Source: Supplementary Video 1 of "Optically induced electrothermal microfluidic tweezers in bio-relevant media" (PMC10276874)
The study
The authors test whether rapid electrokinetic patterning (REP), which combines a uniform AC electric field between parallel-plate electrodes with local laser heating to drive a microfluidic vortex, can be used in media suited to biological cells.

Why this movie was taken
It tests REP on mammalian cells. KPC2 cells (a murine pancreatic cancer line, about 20 µm across) are suspended in an isotonic sugar medium (8.5% sucrose, 0.3% dextrose) in a chip with uncoated, transparent ITO electrodes. The field is 20 Vpp at 20 kHz with a -200 mV DC offset; the laser spot is 40 mW. The small white dots are 1 µm polystyrene particles added as flow tracers. Single greyscale view, looking onto the electrode plane. Playback is sped up 4 times; no clock or scale bar is visible in the frames seen. The paper does not state whether the laser spot or the chip is moved during filming, so motion relative to the image frame and relative to other objects should be distinguished.

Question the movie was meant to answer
How do a cell and the surrounding tracer particles behave, relative to each other and to other objects in view, when REP is applied?

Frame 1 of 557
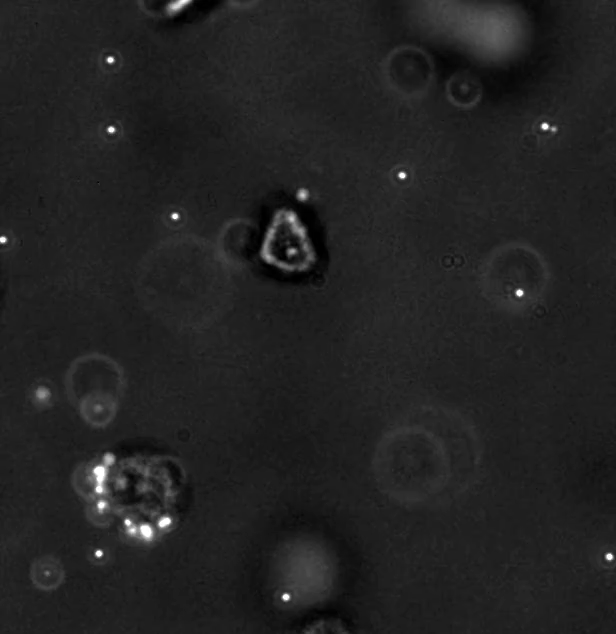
KPC2 cells, detached mouse pancreatic cancer cells, are suspended here as passive bodies. The sugars keep them osmotically balanced while adding few ions, so the medium conducts poorly and limits field-driven heating and electrode reactions. In REP, the laser warms a small spot on the electrode, making the fluid's conductivity and permittivity uneven. The AC field pushes on that unevenness and normally drives a ring-shaped vortex, drawing fluid in along the electrode and up over the spot, while electrode-particle forces can hold objects near the surface. The test is whether a cell, much larger than a tracer and polarizing differently, is carried, held or left behind.

At this moment nothing shows a formed trap. In-focus tracers lie scattered, with no gathering around an obvious hot spot, and other tracers, defocused into rings, probably sit at other depths. The rounded, granular body at lower left is probably a KPC2 cell, with beads clustered along its left and lower margins. They may have stuck to its surface or been gathered by earlier flow. The smaller angular body near the centre could be a shrunken cell or debris, and the blurred masses are probably cells out of the focal plane. One still cannot show whether the field or laser is on, or whether the cells are viable.

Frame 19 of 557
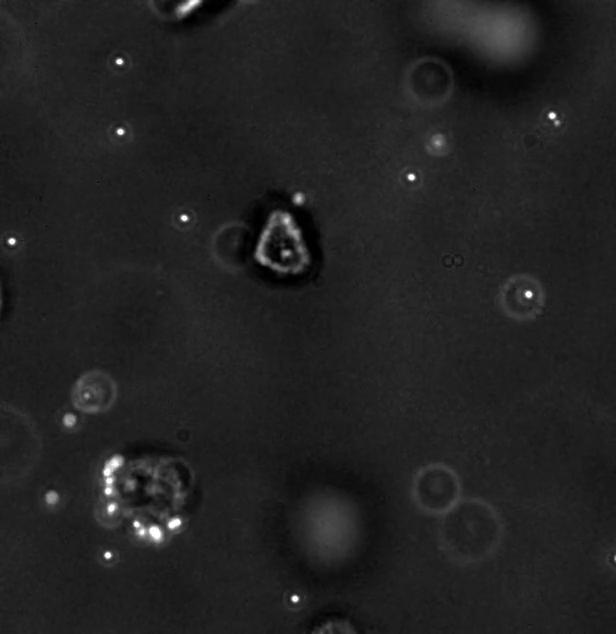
The large granular cell is behaving as if anchored, while the angular body near the centre is free of the surface. The granular cell, its clustered beads and the sharply focused tracers all shift together with their spacing unchanged. The simplest reading is that they are stuck to the electrode and the chip is moving slowly, so they mark the substrate rather than the flow, which corrects my earlier treatment of the cell and these tracers as freely suspended.

Against that reference, the angular body and the bead beside it slip the opposite way by about a fifth of the granular cell's width. That could be an early sign of REP holding it as the chip moves, but drag or local flow could do the same.

The medium is circulating: defocused tracers travel in different directions, and several rings shrink as their beads approach the focal plane, too fast for 1 µm polystyrene to be merely settling. A blurred cell below also drifts relative to the substrate. A vortex is plausible, but no inward gathering is visible.

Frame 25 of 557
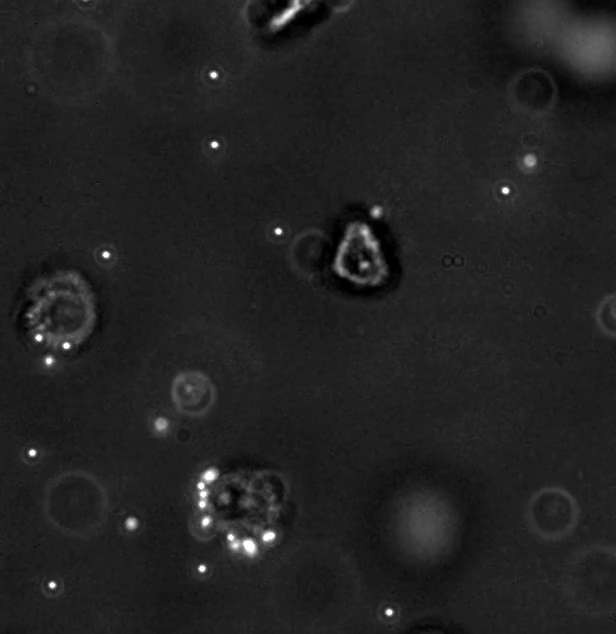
The loose angular body resists being carried off, the first sign of a weak hold. The chip made a brief step, fast midway and nearly stopped by the end, while specks on the optics stayed put, confirming that the substrate moved. The body covered over four-fifths of that distance, lagging by about a fifth of the granular cell's width. Its slip does not follow the chip's speed: it is slight at first, then steady, and continues as the chip stops and the body halts in view. Simple drag lag should fade as the chip stops, so a pull back toward its earlier place, probably from inflow, fits better. The bead at its upper margin slips exactly with it and may be attached. Other tracers near focus do not share that slip; those to the right, upper right and lower left each shift roughly inward.

A second granular cell entered with beads along its lower margin, moving exactly with the attached tracers. Both cells are thus probably stuck to the electrode, too firmly for the flow to lift them.

Relative to the substrate, several strongly defocused tracers spread outward, while a blurred cell moves back toward mid-field. Opposing motions at different depths would fit a vortex's outflow and return limbs, but no capture is visible.

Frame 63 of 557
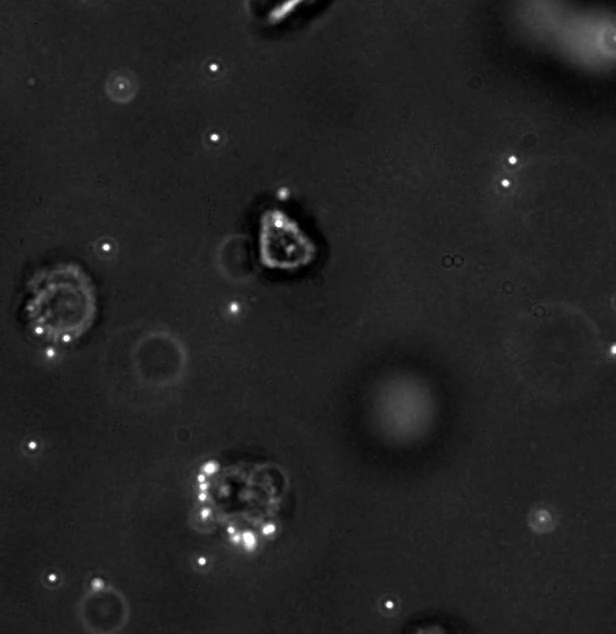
The REP vortex now shows itself, and the loose angular body behaves as though drawn to a preferred place within it. With the chip almost still, the body crosses roughly a granular-cell width of substrate, quick at first and nearly stopped by the end, passing over a stuck tracer without dislodging it. That return, opposite to the earlier chip step, suggests recovery toward a stationary laser spot, though an eddy or surface contact could also stop it.

The bead at its upper margin makes the same excursion and shifts only slightly around it, so it is probably attached and cannot serve as an independent flow marker.

The medium seems to circulate in a loop: a bead beneath the body moves toward it near focus, another approaches, then defocuses and reverses, and outer tracers travel outward while refocusing. A blurred cell accelerates inward over most of the interval, still at another depth, as expected if inflow strengthens toward the centre. The two granular cells stay anchored, so adhesion still outweighs flow and electrical forces on them.

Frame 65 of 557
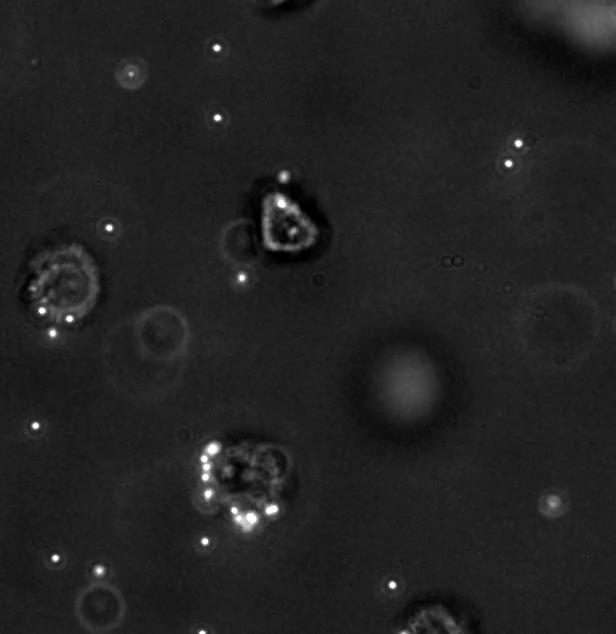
The loose angular body is again being carried with the medium rather than held firmly. The chip has begun another step, accelerating over the interval. The body covers about nine-tenths of the distance travelled by the stuck cells and tracers, slipping back only about 2% of a granular-cell width. A stiff trap at a stationary laser spot would have left it behind. A soft vortex trap, displaced first and restoring later, remains possible, but the slip is too small to show it.

The clearer sign of circulation is the near-focus bead beneath the body, which outruns the moving chip and closes in on it. A defocused tracer on the opposite side also heads inward, while several toward the lower margins move outward, probably in the return limb at another depth. The blurred cell barely creeps inward.

The two anchored cells, and a third entering from below, move with the substrate. A bead in the first cell's lower cluster seems to shift or defocus, so it may be loosely tethered.

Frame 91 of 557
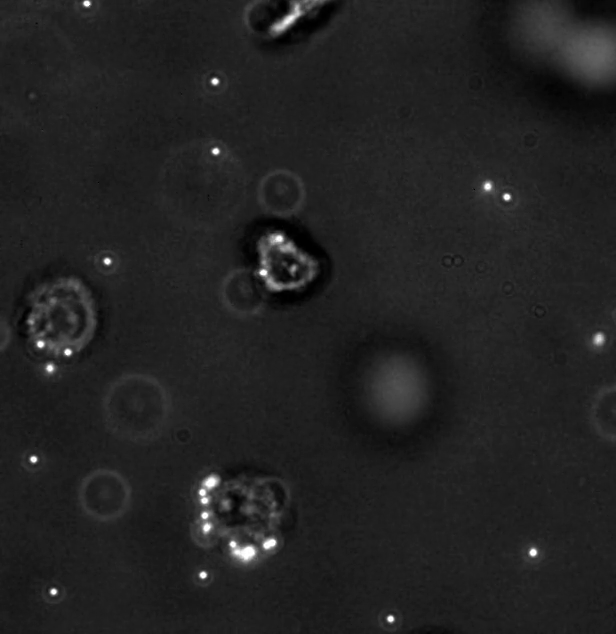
The vortex is now easier to read, and the loose angular body sits close to its inflow centre. At the focal plane, probably near the electrode, tracers converge: the bead beneath the body reaches its left margin and stays there, while one bead of the pair on the right leaves its stuck neighbour and heads inward. Another tracer on that side comes into focus and then turns inward, linking the two limbs of the loop. Rings on the lower left move outward, at another depth.

The bead above the body separates and defocuses, as expected if flow lifts it away, so its attachment was at most weak.

The chip ends its step and backs up slowly; the body meanwhile moves back much farther, outrunning the substrate by about a quarter of a granular-cell width. As the chip then accelerates past that point, the body slips the opposite way by about two-thirds of that gain. Drag cannot make the body overtake a nearly still chip, so a soft hydrodynamic trap is favoured. The blurred cell keeps drifting inward, while the granular cells remain stuck.

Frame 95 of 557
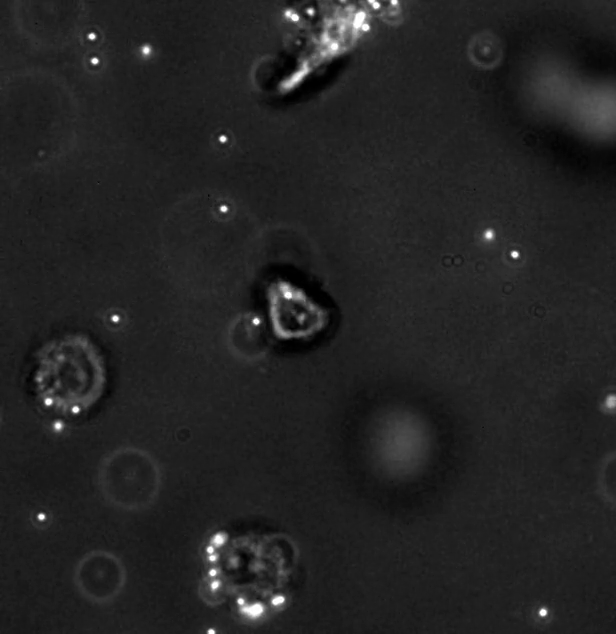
The loose angular body is still being carried by the medium, with some lag. During one chip step, fastest midway, it slips back by about a tenth of a granular-cell width. The mobile bead of the right-hand pair lags by a similar amount, so shared flow explains the slip better than a trap acting on the body alone.

The bead at the body's left margin also lags and shifts slightly outward while staying in focus, coming out against the faint round outline beside the body. It has not left, so it may be held there by inflow or loose attachment. The bright bead at the upper margin keeps pace with the substrate as the body slides across it, so it is probably stuck to the electrode.

Circulation persists: the pair bead and blurred cell creep inward, lower-left defocused tracers travel outward, and the tracer above the body defocuses further as it draws nearer, probably changing depth. The granular cells and a bead-laden mass entering above, perhaps clumped cells or debris, stay anchored.

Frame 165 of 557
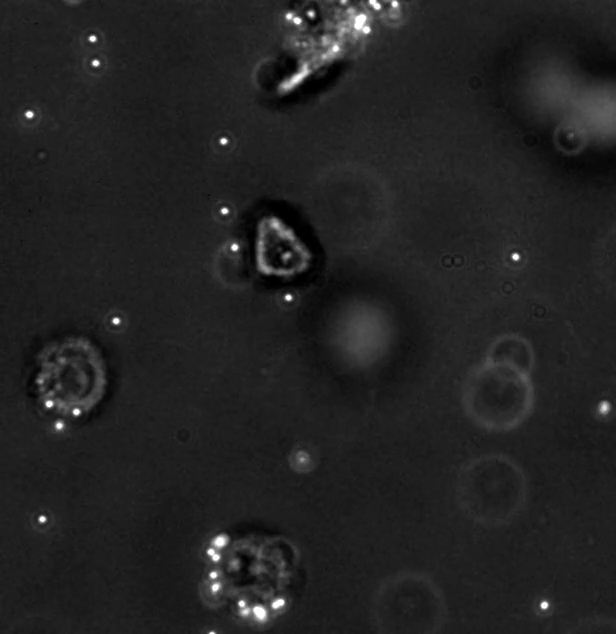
The loose angular body is being drawn to a preferred position and held there while smaller tracers pass through, the clearest sign yet of a soft REP trap. With the substrate nearly still, it hesitates briefly, then crosses about four-fifths of a granular-cell width, mostly in the first half, and almost stops although the blurred cell keeps moving inward. Frame 95's shared-flow explanation therefore now looks incomplete.

The mobile bead from the right-hand pair travels in along the focal plane to the body's right margin, then defocuses and turns back outward, so upflow probably lifts it off there. A tracer from the upper left also comes in and defocuses, while lower-left tracers stream outward at another depth. The body probably stays down because of its size, weight or electrode attraction, which these frames cannot separate.

The left bead travels with the body, suggesting loose attachment or shared flow. The former upper-margin bead stays put as the body slides off it, confirming that it is stuck, like the granular cells.

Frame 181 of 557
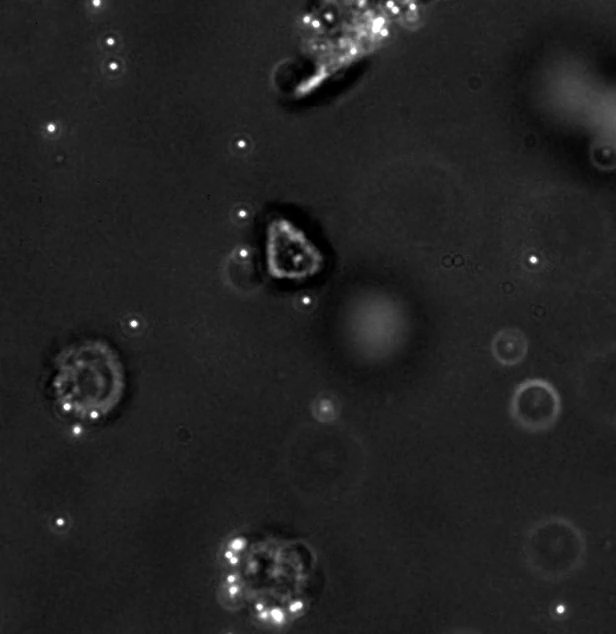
The vortex is holding the loose angular body softly, and a fast chip movement can still carry it off. While the chip creeps, the body stays almost fixed in view as the stuck cells move beneath it. When the chip then jumps, the body goes most of the way with it, so most of its slip, about a tenth of a granular-cell width, builds up during the slow phase. That fits a weak restoring force at a stationary laser spot, with drag winning at higher speed. The bead on its left lags similarly, so local flow may still be doing the holding.

The bead below travels steadily inward by about four-fifths of a cell width near focus, and a loose tracer at upper left also moves inward. Two large rings at lower right travel outward as they shrink toward focus, while a smaller ring above them refocuses and heads inward, consistent with both limbs of one loop. The blurred cell closes in by about a fifth of a cell width but remains at another depth, not captured. The granular cells stay stuck.

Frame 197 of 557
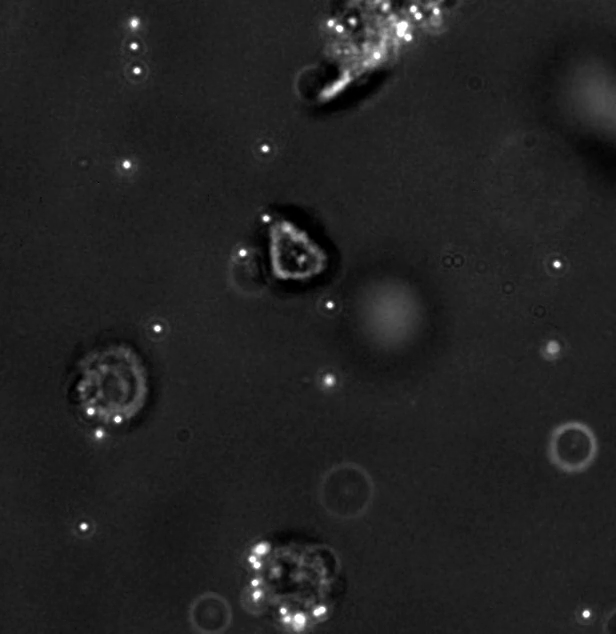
The vortex is restoring the loose angular body to its preferred position after a chip step, the best evidence so far for a soft trap. The first chip step carries the body partway; then, while the chip only creeps forward, the body drifts backward in view until the next step drags it on. Drag from the moving electrode would not reverse it like that. It ends almost where it began, having slipped about a quarter of a granular-cell width over the substrate.

The left bead makes the same excursion, so inflow probably supplies the restoring force. Tracers from upper left and below also come inward, on paths meeting near the body's left side, probably closer to the inflow centre. The blurred cell drifts in, still uncaptured.

Lower defocused tracers stream outward, one passing the first, bead-laden granular cell without shifting it. The small right-hand ring, which I called inward-moving, goes outward here and stalls as it refocuses, probably descending between the limbs.

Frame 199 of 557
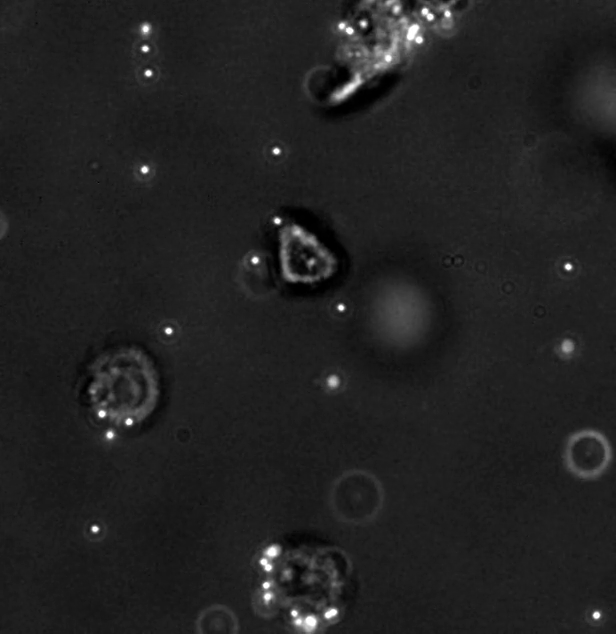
The loose angular body is being dragged along with the chip again, and this short, steady step adds no new evidence for trapping. It covers nearly nine-tenths of the substrate's travel, slipping only about 2% of a granular-cell width, close to the measurement limit. A weak restoring flow would probably have too little time to act.

The small tracers show that the vortex still runs. The upper-left bead outruns the chip, coming inward by about a tenth of a cell width. The bead on the body's left slides along its margin, so it is probably not attached and the frame 165 suggestion of a loose bond weakens. The bead below lags and slips sideways while blurring slightly, rather than continuing straight inward; it may be starting to lift out of the focal plane.

Defocused tracers along the lower side keep moving outward relative to the substrate, consistent with the return limb. The blurred cell barely moves relative to the substrate, and the granular cells stay stuck.

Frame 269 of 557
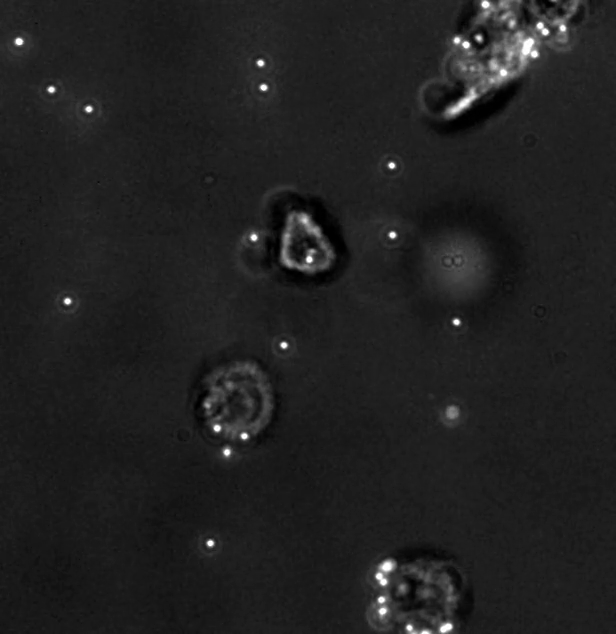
The vortex is now holding the loose angular body in place while the chip moves beneath it, the strongest evidence yet for a soft trap. With the chip almost still, the body first drifts back by about a third of a granular-cell width and settles. When the chip then moves on unevenly, each faster stretch carries the body forward, each slower one leaves it almost fixed in view while the stuck cells keep going, and when the chip finally stops the body runs backward again. Its slip stays much the same whether the chip is fast or slow, which fits a restoring pull acting on a displaced body rather than drag. It slips about 1.5 cell widths overall, sliding over the stuck bead at its margin without dislodging it.

The lower bead comes in near focus and stays within the body's outline, so my suggestion that it was lifting off was wrong. The left bead is held alongside, by attachment or shared inflow. Tracers from the left converge but defocus beside the body, probably in upflow, while a lower ring refocuses and turns inward.

The blurred cell nears at first, then moves partly with the chip but lags it, slipping inward by about a cell width in all without being captured. The granular cells remain stuck.

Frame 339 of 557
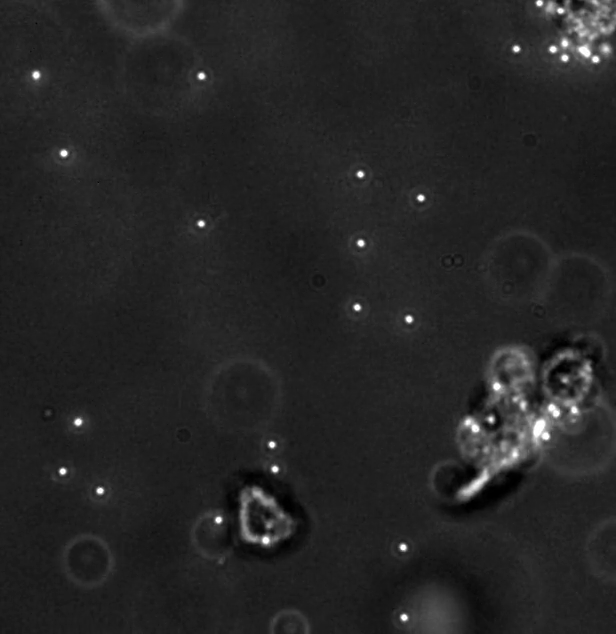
The vortex is pulling the loose angular body back from both sides of a preferred position, the strongest test yet of a soft trap. The chip first steps one way and drags the body along; as the chip begins to reverse, the body outruns it. A faster step then carries the body past its earlier position, and with the chip almost still it returns by about three-quarters of a granular-cell width. A further, smaller step displaces it again, and again it moves back once the chip pauses. Neither drag nor a steady one-way current explains these reversals. The final, fastest step sweeps it nearly three cell widths away, almost fully with the chip, so fast transport still overrides the hold.

The left bead and the bead within the outline stay with the body throughout, making attachment or close coupling likelier than shared inflow alone. A tracer on the left creeps inward near focus, while right-hand rings travel outward and shrink, fitting the return limb.

The blurred cell drifts inward about 0.6 cell widths over the substrate but is carried off, uncaptured. The granular cells and the bead-laden cell clump remain stuck.

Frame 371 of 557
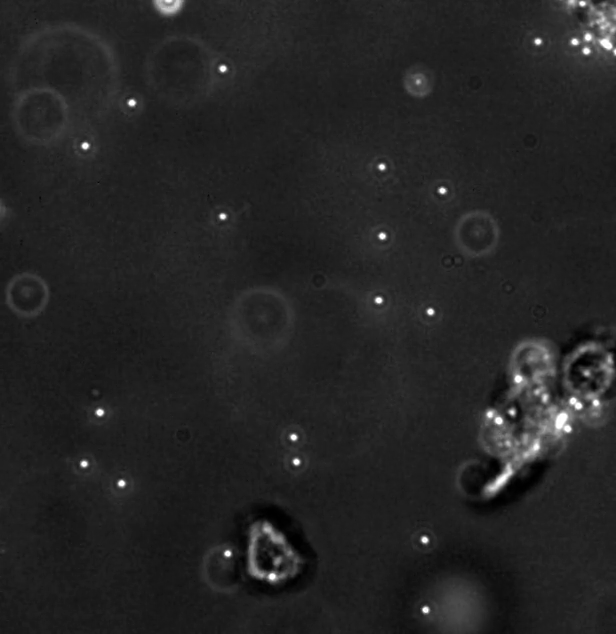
The vortex no longer recovers the loose angular body after the sweep; instead the body drifts slowly farther from its preferred place. The last step left it about three and a half granular-cell widths away, and with the chip creeping it slips outward over the substrate by about three-quarters of its own length. It keeps that direction throughout, outrunning the chip on one fast step and lagging on the reverse step. Its earlier returns were toward mid-field, so it has probably been carried beyond the reach of the inflow into a weak outward or sideways current.

Tracers still point to the old centre: one from the upper left travels inward in focus, a compact defocused one comes in from the upper right, and a ring above the body sharpens, then runs back toward mid-field, away from the body, as it spreads out of focus again. The blurred cell, equally far out, makes almost no progress over the substrate.

The bead within the outline apparently slides out below the body and later lies within it again, so frame 339's case for firm attachment weakens; flow or short-range attraction may keep it near. The left bead stays beside a faint round outline moving with the body, probably a membrane bleb to which it is stuck.

The granular clump stays anchored, although its elongated end shifts slightly, suggesting incomplete adhesion.

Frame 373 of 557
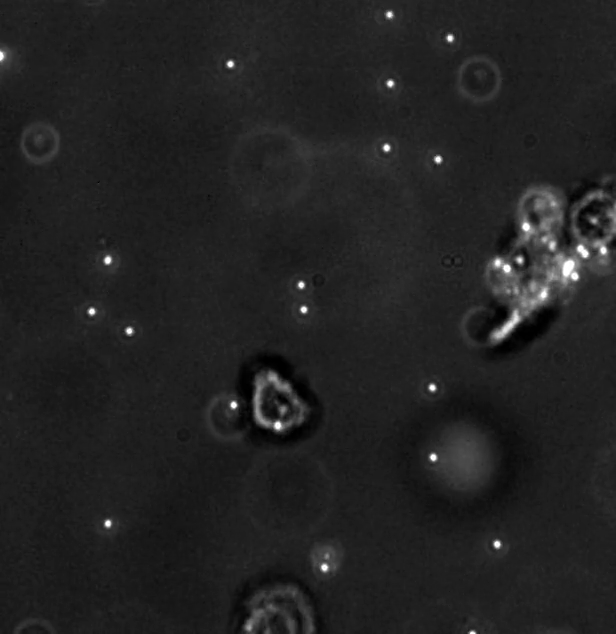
The chip's step overrides REP's pull on the loose angular body. After creeping briefly, the chip jumps more than two body lengths, and the body travels about 99% of the way with the stuck tracers, slipping only 2-3% of its own length. Slip apparently depends more on the time available than on distance moved, as expected if a slow flow acts on a body coupled viscously to the surrounding medium. The jump returns the body toward mid-field passively, so it is not evidence of recovery into the trap.

The left bead slips slightly more, by about one bead width, so it is not rigidly attached. The bead at the lower margin and the probable bleb stay with the body.

Circulation continues: the left ring shrinks as its bead moves toward mid-field, while the ring above the body expands with almost no sideways movement, so its bead is probably moving vertically out of focus. The granular clump keeps its shape through the jump, showing strong overall adhesion. The second granular cell comes back into view below, in its old place among the stuck tracers, so it too has stayed anchored.

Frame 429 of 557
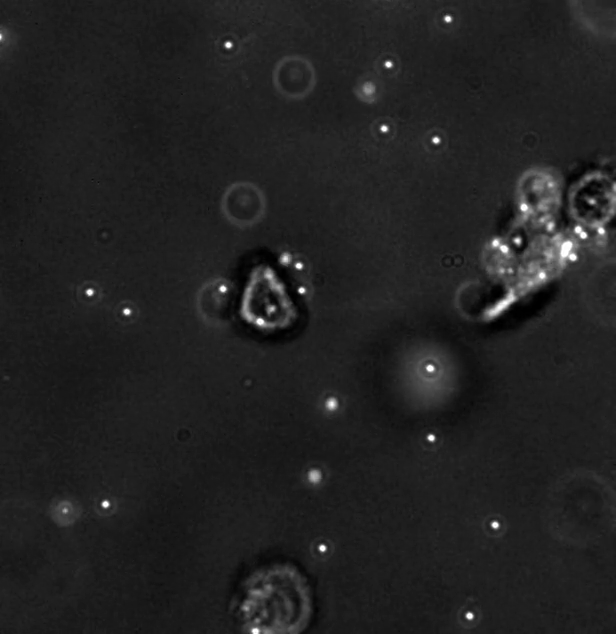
The vortex draws the loose angular body inward until its slip over the substrate nearly stops, reversing its outward drift at frame 371 now that the chip's jump has brought it back within reach. It first outruns the chip's large step, then holds nearly steady in view as the chip creeps back, and finally moves back almost with it. It gains about 1.3 body lengths on the stuck tracers, mostly early. Slowing fits arrival near an inflow centre, but a trap at a stationary laser spot should pull harder as the chip carries the body off, so contact with the stuck bead pair at its margin may be braking it.

The loop is unusually clear: a ring below the body travels outward while refocusing, then turns inward near focus. Another tracer comes in from below, and one from the left crosses the body's upper edge to the stuck pair, so the inflow centre probably lies beyond the body.

The blurred cell gains about a body length inward, mostly in one mid-interval surge, still out of focus. The second granular cell remains stuck. The clump's tip flexes slightly during the step, then holds.

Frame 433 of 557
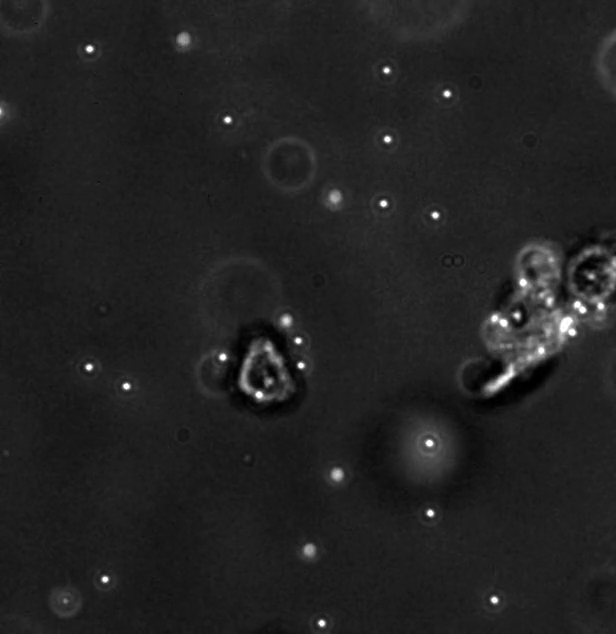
Inflow is pulling small tracers toward the region just above the loose angular body, but the body itself is swept along by the chip. The chip accelerates, then slows, moving just over one body length. The body covers about 98% of that, slipping back only 2-3% of its own length, so this step is too quick for a weak restoring force to show, and the stuck bead pair may also hinder it.

The tracers sense the flow more readily. One from the upper right outruns the substrate by about two-thirds of a body length, still near focus. The ring above the body also moves inward but nearly doubles in diameter, so its bead is probably changing depth, perhaps entering upflow. The bead that had reached the stuck pair now slips upward and blurs, while the left bead lags by about a tenth of a body length, sliding along the probable bleb.

A lower-left ring travels outward, fitting the return limb. The blurred cell creeps slightly relative to the substrate, uncaptured, and the granular cells stay anchored.

